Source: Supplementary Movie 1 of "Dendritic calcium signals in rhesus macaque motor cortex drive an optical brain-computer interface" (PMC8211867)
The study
The authors built an implant and head-restraint system for two-photon calcium imaging through a window over the motor cortex of awake rhesus macaques making arm reaches. They ask whether signals from fine neural processes near the brain surface can be recorded during movement and whether they relate to it.

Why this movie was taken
It is an example of the raw in vivo data, recorded during a reaching task, from a field containing dendritic processes. Neurons carry a virally delivered GCaMP calcium sensor (brighter when calcium rises); the exact construct and the animal are not stated for this movie. Single greyscale panel, 512 x 512 pixels, one focal plane. In the study, planes were typically 150-350 µm deep and full frames were usually taken at 30.3 Hz; the depth, frame interval and any averaging or speed-up in this file are not stated. No clock, scale bar or marks for reach events are visible in the frames supplied.

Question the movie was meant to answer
What can be seen of dendritic processes in this field during the task, does their brightness change over time, and how steady is the image?

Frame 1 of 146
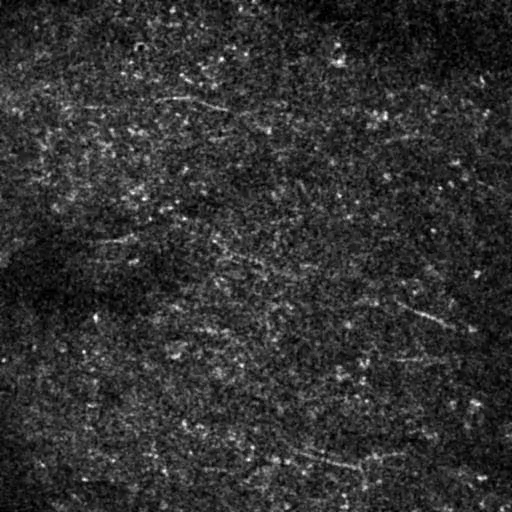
This is the superficial neuropil of a macaque's motor cortex, where pyramidal neurons with deeper cell bodies typically send apical dendrites that branch into tufts and receive long-range input. Calcium enters such dendrites through voltage-gated channels when somatic spikes propagate back into them, and through NMDA receptors and local dendritic spikes when synapses drive them. GCaMP binds that calcium and brightens, then dims over hundreds of milliseconds or more as pumps clear it, so it reports activity slowly and indirectly. The experiment asks whether single processes can be followed this way while the animal reaches and its brain pulses and shifts.

At this moment a handful of thin neurites run nearly within the focal plane, including a gently curved one and a straight one far from it, and another seems to fork or cross a neighbour. The many bright puncta are probably processes cut in cross-section, with some spines or boutons; axons cannot be excluded. No neuronal cell body is obvious, which fits a neuropil plane. The dim patches probably lie beneath surface vessels that absorb and scatter light, or hold few labelled processes. Brightness here mixes calcium with sensor expression and focus, so one frame cannot show which neurites are active.

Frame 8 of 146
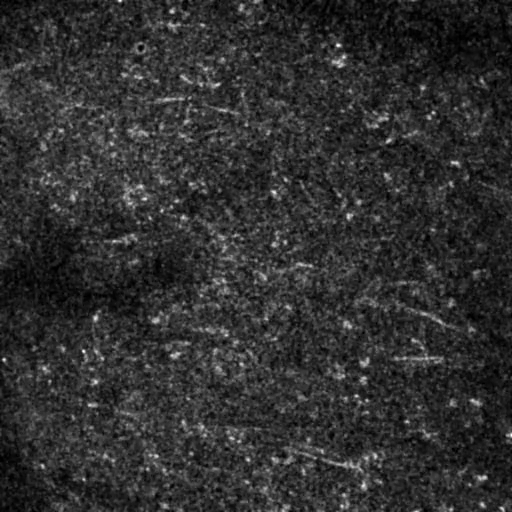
The cortex has probably shifted slightly in depth, so the focal plane now cuts a neighbouring slice of the same neuropil. The gently curved neurite loses its middle stretch while both ends stay visible. The visible stretch of the straight neurite slides slightly along its own axis, as expected when a tilted process meets a moving plane. Other neurites emerge, including a faint arch beside the straight one and a short piece near the field's centre, while one arm of the apparent fork fades and some puncta vanish. Several bright clusters hold their places, so no sideways displacement shows in this file, although it may have been aligned beforehand.

Successive frames share their noise over about eight frames, as in a running average. Real changes are therefore smoothed, and the faintest arrivals, though they persist here, could partly be noise.

Breathing, pulsation or the animal's movement could shift the tissue this way, but none is marked here. One short horizontal neurite brightens along its length, perhaps from calcium entry, though improved focus would look the same. With gains and losses mixed across the field, no dendritic calcium event can yet be claimed.

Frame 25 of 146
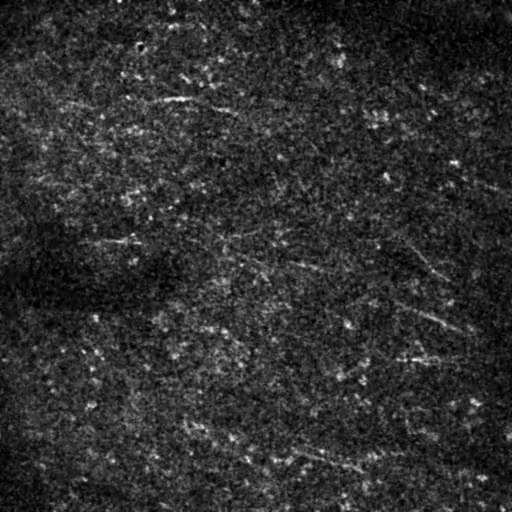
The plane through the neuropil probably drifts slowly in depth, exposing a partly different set of neurites rather than simply returning to the first view. The gently curved neurite brightens from about the middle of the interval and largely regains its lost middle stretch, so that gap was a change in visibility, not a broken process. Around frames 17-21 a bowed process, a second arm and a short stub in the central neuropil are faintly visible together as a Y, a possible dendritic branch point. Late in the interval, a thin oblique neurite emerges above the straight one along much of its length and persists. Meanwhile the faint arch beside the straight neurite fades, as does a long, faint process in the lower neuropil. Many bright puncta keep their positions.

In the last few frames the neurite bordering the large dark patch becomes about half as bright again along an unchanged course. Calcium entering it, or the curved or oblique neurite, could do this, perhaps through back-propagating spikes or dendritic depolarisation. But better focus would look similar, simultaneous losses nearby favour a focal change for at least part of it, and no reach is marked to link it to movement.

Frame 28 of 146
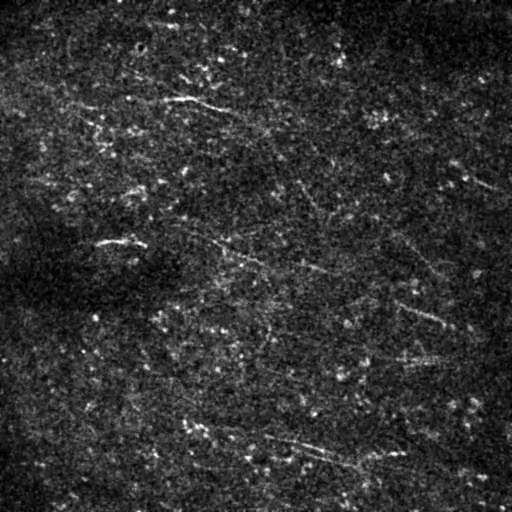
Calcium has probably begun to rise quickly in the neurite that borders the large dark patch. It nearly doubles in brightness over three frames along a course that was already faintly traceable, so it has not simply slid into view. A back-propagating or local dendritic spike opening voltage-gated channels could admit calcium this way. In the lower neuropil, one of two nearly parallel strands brightens together with the arm beyond their meeting point, as two parts of one dendrite might, while the parallel partner does not.

The focal plane is moving too, because neurites elsewhere gain and lose visibility together. The gently curved neurite becomes continuous through its former gap, a long, thin process emerges across the field's centre and many puncta sharpen. Over the same frames, the oblique neurite above the straight one fades, the straight one loses its outer end, and the short horizontal neurite below it dims. Improved focus could therefore add to the bright neurites' rise. A slow decay in place, or this same view without the extra brightness, would separate calcium from depth. Puncta barely move sideways, so the instability is mainly in depth.

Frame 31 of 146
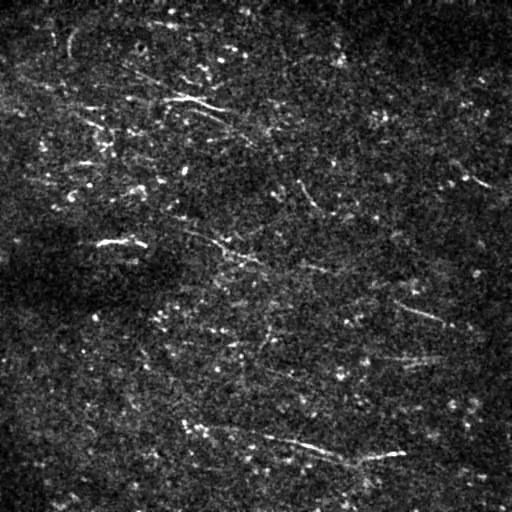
Calcium is probably still rising in several neurites while the plane keeps moving in depth. The neurite bordering the dark patch brightens by about another quarter and levels off, close to the limit of the display. The lower strand and the arm beyond its meeting point grow into one bright, angled line, whereas the strand's parallel partner weakens, so the two strands probably belong to different processes. Farther out, a short arched process rises from almost nothing, through calcium entry, arrival in the plane or both.

Depth motion is clearest around the gently curved neurite. An oblique process strengthens from a faint trace until it meets or crosses the curved neurite, and a thinner one emerges alongside it. One plane cannot show whether these join as branches or merely pass close by. Most of this develops by frame 30 and is still present in the last frame, while the oblique neurite above the straight one disappears. Shared calcium entry could brighten related branches together, so a local dendritic contribution remains possible in the bundle, but it would not explain these losses.

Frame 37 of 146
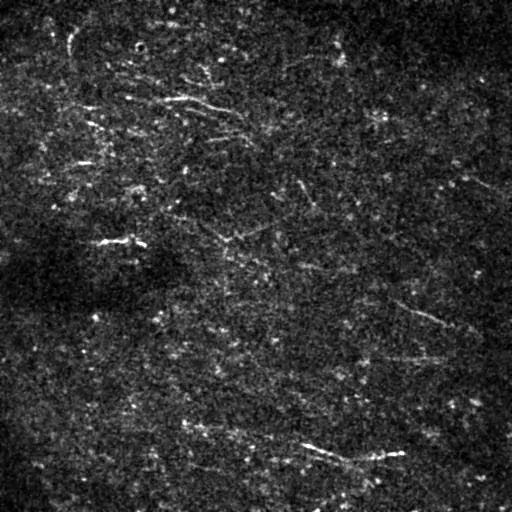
Calcium probably stays high in the neurite bordering the dark patch and in the angled lower dendrite, while the short arched process keeps brightening until about frame 36. The plane is meanwhile leaving this depth: many puncta dim from about frame 34, the oblique neurite that met or crossed the curved one fades, mostly over the last two frames, and its thinner neighbour dims. The bordering neurite loses under a tenth of its brightness over the same frames, so its signal is not simply following focus. The lower dendrite keeps its outer part but loses part of its inner stretch, as expected for a tilted process.

The curved neurite stays continuous, and its outer end becomes easier to follow. Its fate differs from its neighbours', which weakens the idea that shared calcium entry brightened the bundle as one branching dendrite.

In the central neuropil, the long thin process breaks up beyond the stub. A faint arm strengthens by about frame 35 until it meets, in a V, another thin process lying just beside the long one, near where the Y appeared around frames 17-21. This could be a dendritic branch point or two processes passing closely.

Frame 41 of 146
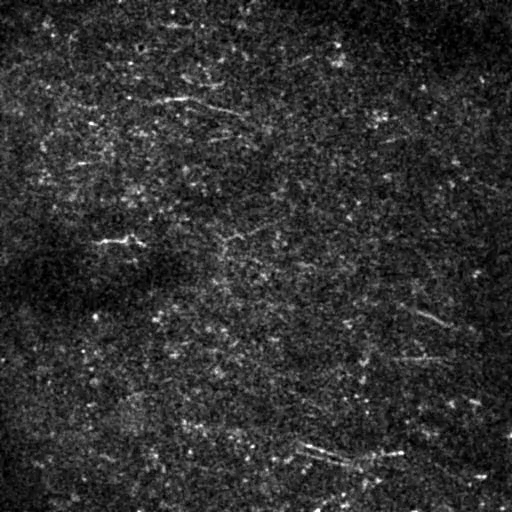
Calcium is probably now being cleared from several neurites at once. The neurite bordering the dark patch dims by over a fifth without moving, the angled lower dendrite fades faster, and the short arched process drops to a faint trace. Pumps extruding calcium and GCaMP releasing it would dim a process in place like this. The bordering neurite remains far brighter than before its rise, so it is recovering more slowly than the other two.

The focal plane is still creeping through the neuropil, so part of the fading, especially of the arched process and many puncta, may be defocus. The V in the central neuropil comes apart: one arm fades while the newer arm and a short stub below the meeting point remain, so its arms evidently lie at different depths or tilts. The straight neurite loses its inner end but keeps its outer stretch, and the lower strand's partner reappears alongside it. A faint process also emerges far from the bundle.

The curved neurite dims yet stays continuous. A diffuse, rounded patch in the lower neuropil becomes slightly clearer, possibly an out-of-focus cell body, although no nucleus or outline is resolved.

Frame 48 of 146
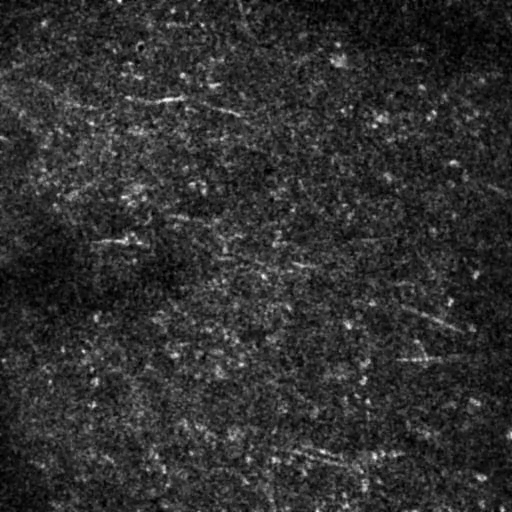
Calcium in the neurite bordering the dark patch is probably still falling. It loses about another quarter of its brightness along an unchanged course, steeply to about frame 45 and then more slowly, while the surrounding view changes little. Continued fading in a fairly steady plane favours clearance over defocus. The lower dendrite's strand and arm also dim toward their neighbours' level.

Slower depth drift probably accounts for the smaller exchanges. The newer arm of the V fades, leaving only fragments around the stub. A short neurite appears between it and the dark patch, another strengthens just beyond it in the central neuropil, and a faint process enters at the field's edge beyond the curved neurite. The curved neurite extends at its inner end while its gap partly reopens at the bend, so the plane cuts a different part of an undulating process. The straight neurite recovers some of its lost stretch.

The rounded patch loses definition, so a cell body there remains unsupported. Many bright clusters barely shift sideways.

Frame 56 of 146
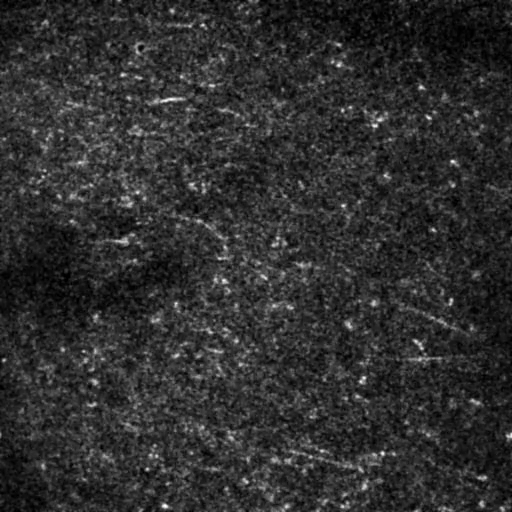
The plane probably drifts slowly in depth and now follows a bending neurite in the central neuropil. The short process that had appeared between the dark patch and the stub lengthens into an arch that turns down toward the stub, and it holds through frame 56. It follows the course of the V's lost arm, so the arch, the V and the stub may all be parts of one branching dendrite, although touching in one plane does not prove continuity.

The running average would stretch even a fast calcium signal over several frames, so the arch's gradual growth cannot separate activity from focus. The curved neurite loses its inner end and its gap at the bend widens, while one of the two lower strands mostly fades as the other stays traceable. These losses favour motion. A small hooked process above the short horizontal neurite sharpens.

The neurite bordering the dark patch keeps dimming slowly, now with less than a fifth of its peak rise left, which fits the tail of GCaMP's return toward rest. No new dendritic event stands out.

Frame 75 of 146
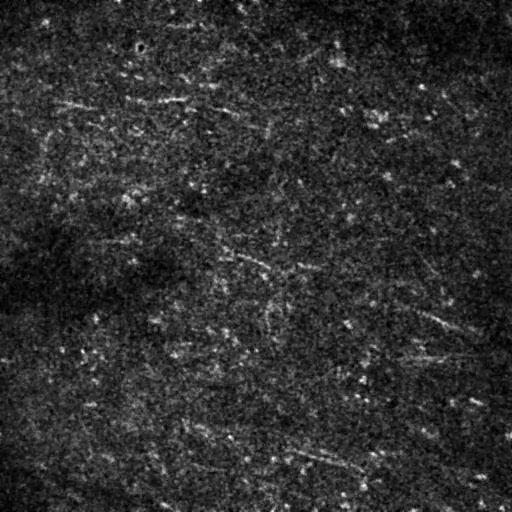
Calcium has probably begun to rise in a dendrite of the central neuropil. A bright oblique neurite running outward from near the stub emerges from about frame 73, and by frame 75 has more than doubled its contrast along its length. It lies on the course of the long thin process seen around frames 28-34. Nearby, a faint looping process is starting to appear. Such speed suits spike-driven calcium entry, although a process coming into focus could rise as fast.

Before this, the neuropil was fairly steady. The bending arch stays traceable until frame 72 and, around frames 59-69, meets the second arm at the stub, making the central Y again. Seeing the same three parts together a second time favours a branch point over a chance crossing. By frame 75 the arch's downturn is lost.

Slow depth drift continues alongside. The curved neurite gains an inner piece, and another short one lines up beyond it, the hooked process weakens, and the second lower strand returns by frame 65-69. These changes are gradual, without a jump across the field. Many bright clusters stay in place.

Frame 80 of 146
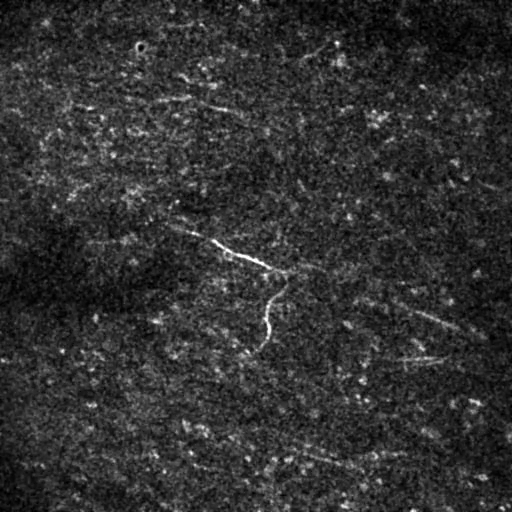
Calcium is rising strongly, very probably, in the dendrite of the central neuropil. The oblique neurite's contrast reaches about six times its level before the rise, far above anything nearby, and it becomes traceable further toward the dark patch. The faint looping process brightens with it, becoming a sinuous branch that approaches the neurite's outer end. This shared rise supports two branches of one dendrite, although their junction stays dim. In mouse visual cortex, sibling branches in layer 5 apical tufts usually show highly correlated calcium signals (PMC6974354).

The focal plane is also moving, back toward the depth seen around frames 28-37: the curved neurite's gap narrows, the lower strands fade and some puncta sharpen. But then the same oblique course was about half as bright even with that depth more fully in view, so focus alone would not explain the brightness now. Back-propagating spikes or a dendritic spike could open the calcium channels; the frames show no clear direction of spread to separate them. No reach is marked, so a link to movement remains untested. A decay in place would strengthen the calcium reading.

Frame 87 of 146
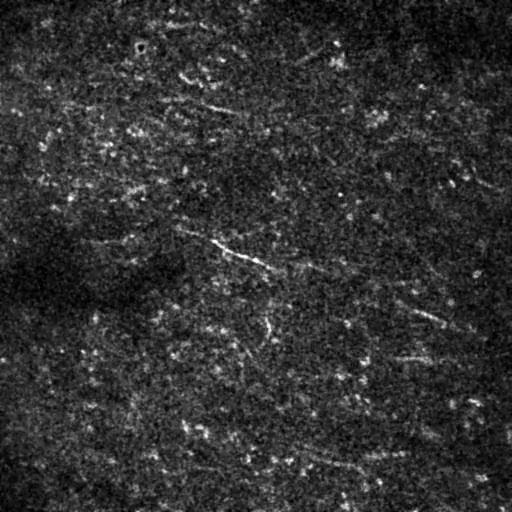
Calcium is probably now being cleared from the central dendrite by pumps, and unbinding from GCaMP. The oblique neurite stays very bright through about frame 83, then dims and thins over frames 85-87 while keeping its course. This is the decay in place the calcium reading needed, although the neurite is still the brightest nearby, so recovery is incomplete.

The sinuous branch falls with it but unevenly: its stretch nearest the oblique neurite disappears around frame 85, then the remaining arc shortens and dims. Uniform clearance would not readily produce that pattern, so a depth shift probably contributes. The hooked process sharpens, the curved neurite's inner piece weakens and a new punctum appears, which also points to motion.

Until frame 83 a faint link joined the two segments, making a shared dendrite more likely, but one plane cannot prove it. The small bulge on the oblique neurite's flank lies where the central stub was seen earlier, so it is more probably that process touching or crossing the dendrite than a spine. Without reach marks or timing, neither the trigger nor the decay rate can be assigned.

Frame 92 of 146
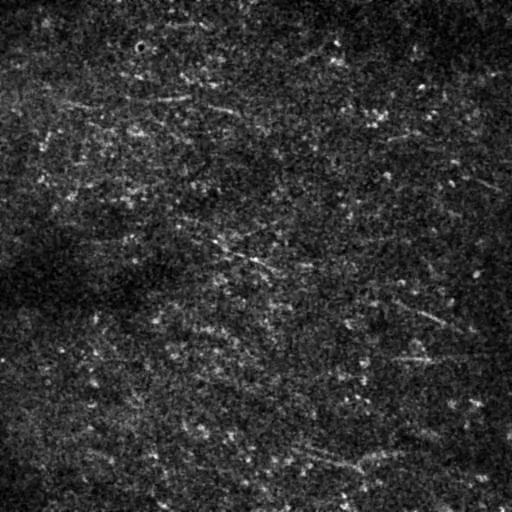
Calcium in the central dendrite is probably still falling back toward its resting level. The oblique neurite dims and thins in every frame, steeply to about frame 91 and more slowly after, but keeps its course. By frame 92 it is a faint line with two brighter spots, perhaps varicosities or stretches nearest focus. It passed half of its rise around frame 90, some seven frames after the peak. The running average spans about eight frames, so the true decay could be faster than it looks. If frames advance at the study's usual 30 Hz, the whole rise and fall since frame 73 takes a little over half a second, plausible for a fast GCaMP.

The arc of its presumed partner branch breaks up by frame 89 and is then lost. Parallel clearance fits this, but the plane is still moving too. The curved neurite strengthens on one side of its gap and dims on the other, a short neurite appears far from the dendrite by frame 91, and a thin process beside the dendrite becomes traceable. The decay strengthens the calcium reading, although its measured speed would include some defocus.

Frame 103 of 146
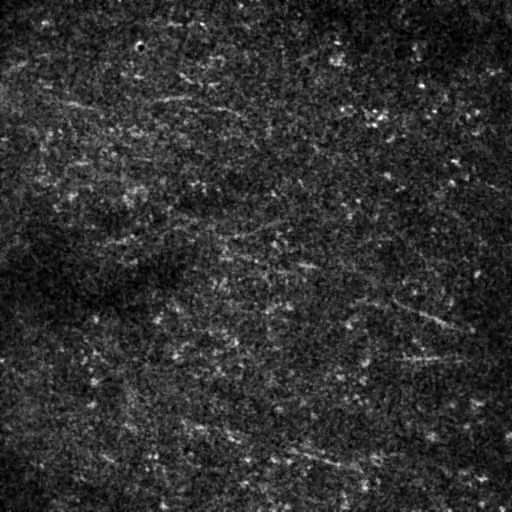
The central dendrite's calcium has probably returned to near rest, ending the transient that began around frame 76. The oblique neurite loses most of its remaining brightness by frame 96, then changes slowly, leaving faint fragments along its old course that barely stand out from the neuropil. The two brighter spots do not persist as a pair, so they offer little support for fixed varicosities or spine bases. No second rise follows, and the presumed partner branch stays dark.

The plane is also still drifting, so part of this last fading may be defocus. The short neurite beyond the dendrite's outer end sharpens, and by frame 103 a faint line extends from beside the dark patch toward the centre. A faint process also emerges near the straight neurite's inner end, while one arm of the lower fork and a short, distant neurite fade. These exchanges resemble the earlier focal shifts, so the new arrivals are not convincing calcium events.

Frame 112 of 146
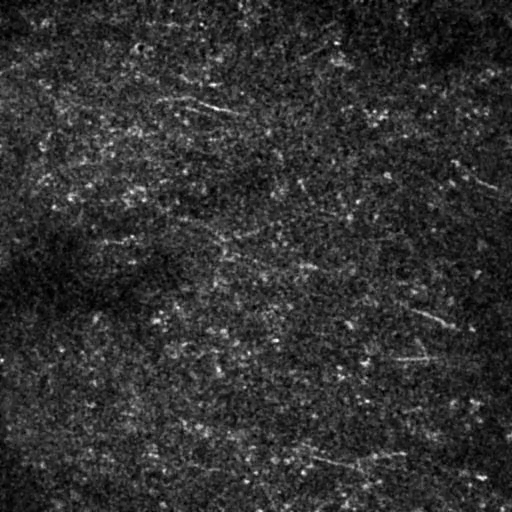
The focal plane has probably shifted in depth again, mostly from about frame 107, bringing neurites that had looked broken into line. The formerly faint outer piece of the curved neurite brightens strongly and meets its inner piece, and a thin strand becomes clear alongside. The two pieces need not be one process, because the inner one does not brighten with the outer. In the lower neuropil, a row of spots beside the strand fills into an arm that meets it in a V. The spots were therefore probably in-focus parts of one undulating process, or its varicosities, rather than separate processes.

In the central neuropil, the arch and a second arm again converge faintly on the stub, as they did around frames 59-69. This repeated Y favours a dendritic branch point, though a close crossing remains possible.

Calcium entry could add to the curved neurite's brightening, but a separate neurite beyond it fades and the straight one loses its inner end. No neurite repeats the central dendrite's large transient.

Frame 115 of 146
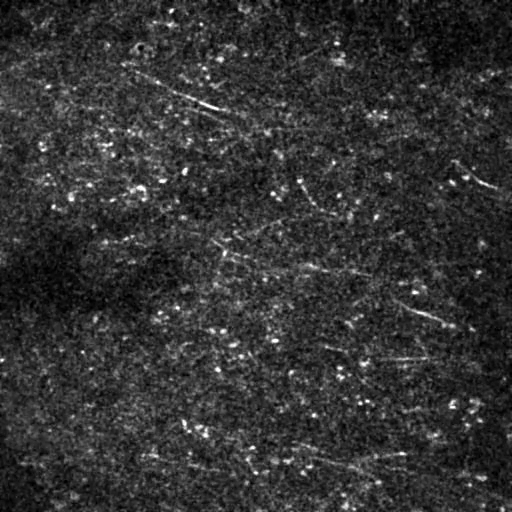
The focal plane probably slides back to near the depth of frames 29-37. Many puncta sharpen together, a short hooked neurite returns, and other processes are lost, as they were then. A straight oblique process appears as a faint trace at frame 113 and fills in until it lines up with the curved neurite's bright outer stretch, while the curved inner piece fades by frame 114 and is gone by 115. The bright stretch may therefore belong to the straight process, with the curved piece crossing or branching there.

This return works as a natural control. The neurite bordering the dark patch and the angled lower dendrite stay dim, and the short arched process is almost absent, although the surrounding neuropil resembles the earlier view. Their brightness around frames 28-41 was thus probably calcium rather than focus, although small differences in depth remain possible.

In the central neuropil, the Y loses its arch arm while its other arm lengthens, and the central dendrite's course reappears faintly beyond the stub, at about a third of its transient peak. That is probably resting GCaMP in focus, not a second event.

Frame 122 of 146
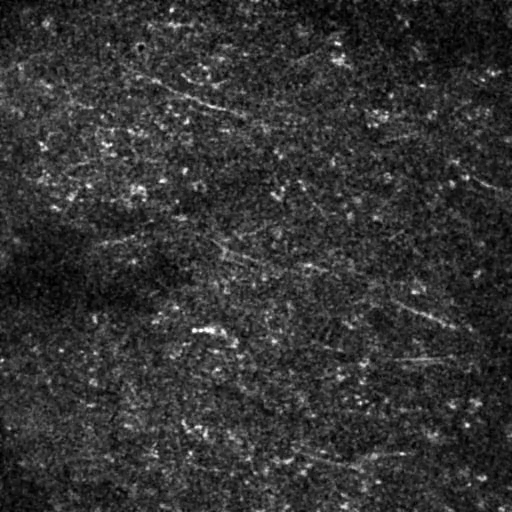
A beaded neurite in the lower-central neuropil has probably taken up calcium. Two separate puncta lay there through frame 117; a row of bright beads then extends from them, present by frame 119, lengthening by frame 120 and bright through frame 122, with a weaker bend at one end. The beads may be axonal varicosities filling through calcium channels during spikes, or swellings on a thin dendrite; no parent cell is visible to decide. The running average spreads any onset over about eight frames, so the rise may have been abrupt but cannot be timed more finely.

Depth motion is a weaker explanation, because around frames 29-37, when the neuropil looked much the same, the two puncta were bright and the row was missing. Faint traces of a row had shown at the start of the movie, so part of it lies near other depths too. Other neurites do change now: the short hooked neurite and the thin strand beside the curved neurite's bright stretch fade, the V's stub blurs, and many puncta dim by frame 122. The beads brighten against that general loss; decay in place would strengthen the calcium reading further.

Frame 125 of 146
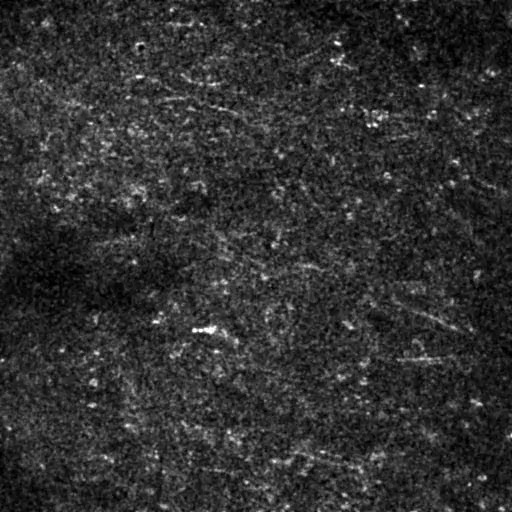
The beaded neurite probably still holds raised calcium. Its beads stay in place and remain the brightest structure nearby through frame 125, with the stretch nearest the bend growing brighter and more merged, and the weak bend still traceable. Many puncta elsewhere dim meanwhile, which modestly strengthens the calcium reading, but no decay has begun and a process settling into focus could look similar.

The surrounding neuropil mostly reports another depth shift. The straight oblique process that continued the curved neurite's bright outer stretch breaks up from frame 123, as the curved inner piece returns and sharpens by frame 124, largely reversing the swap around frame 115. The outer stretch dims but survives under both partners, so neither clearly owns it, and a branch point or close crossing remains possible. The small hooked process above the short horizontal neurite reappears, while the lower V loses an arm and the central stub blurs. This is therefore not a simple return to the frame 112 view.

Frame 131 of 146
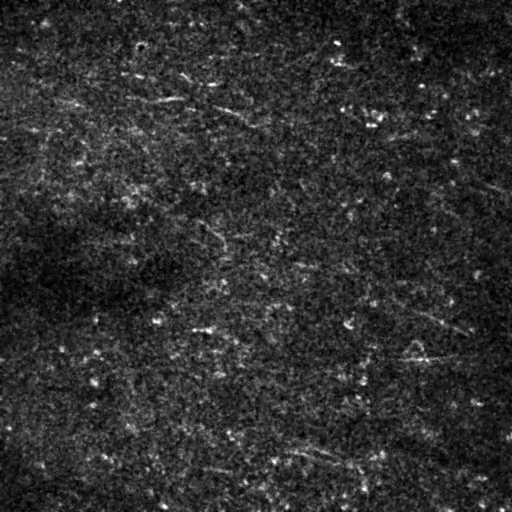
Calcium in the beaded neurite is probably now being cleared, supplying the decay in place that the frame 122 note needed. Its beads hold position while they dim and thin progressively from frame 127, and the weak bend breaks up to scattered spots by about frame 128. The beads are still brighter than their surroundings at frame 131, so recovery is incomplete.

Defocus probably contributes, because the plane is moving again. In the central neuropil, the arch becomes traceable from frame 127 and sharpens, turning down to the stub. This repeated view supports continuity between them. The curved neurite's inner and outer pieces both sharpen but do not quite align, so their link stays open. The small hooked process fills into a closed arch on the short horizontal neurite, the two lower strands separate clearly, and the straight neurite loses its inner end.

A faint arc beyond the beads might be part of a cell-body rim, but no complete outline or nucleus is resolved.

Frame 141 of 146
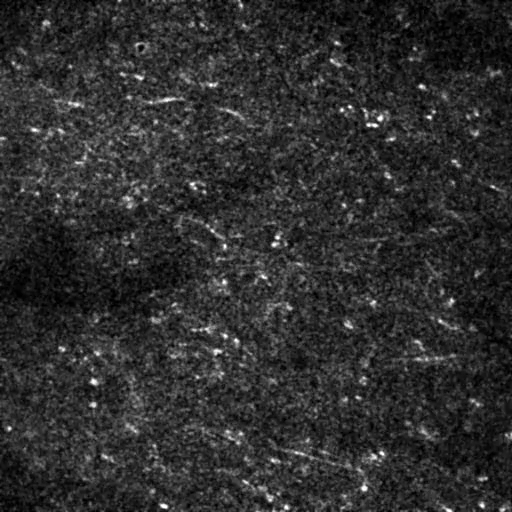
The beaded neurite's calcium has probably fallen most of the way, then levelled off. Its beads keep their places and dim to about half of their peak by frame 134, after which they hold as a thin line with a weak bright end through frame 141. The plateau is somewhat above the faint trace present early in the movie, so either some calcium remains or the resting process is now nearer focus. Meanwhile a slanting row of spots beyond the beads sharpens from frame 133-136 and holds, with a thin line continuing from it by frame 141. The bend was therefore probably defocused rather than lost, although different parts of one process may also handle calcium differently.

The plane is still moving in depth. A new oblique neurite emerges in the lower neuropil by frame 136 and strengthens, while one lower strand sharpens and its partner fades. The straight neurite shortens, the closed arch on the short horizontal neurite breaks open, and another arch near the bright cluster appears only around frames 133-136. The central arch extends at its upper end, still turning down toward the stub. Such exchanges fit motion better than new calcium events.

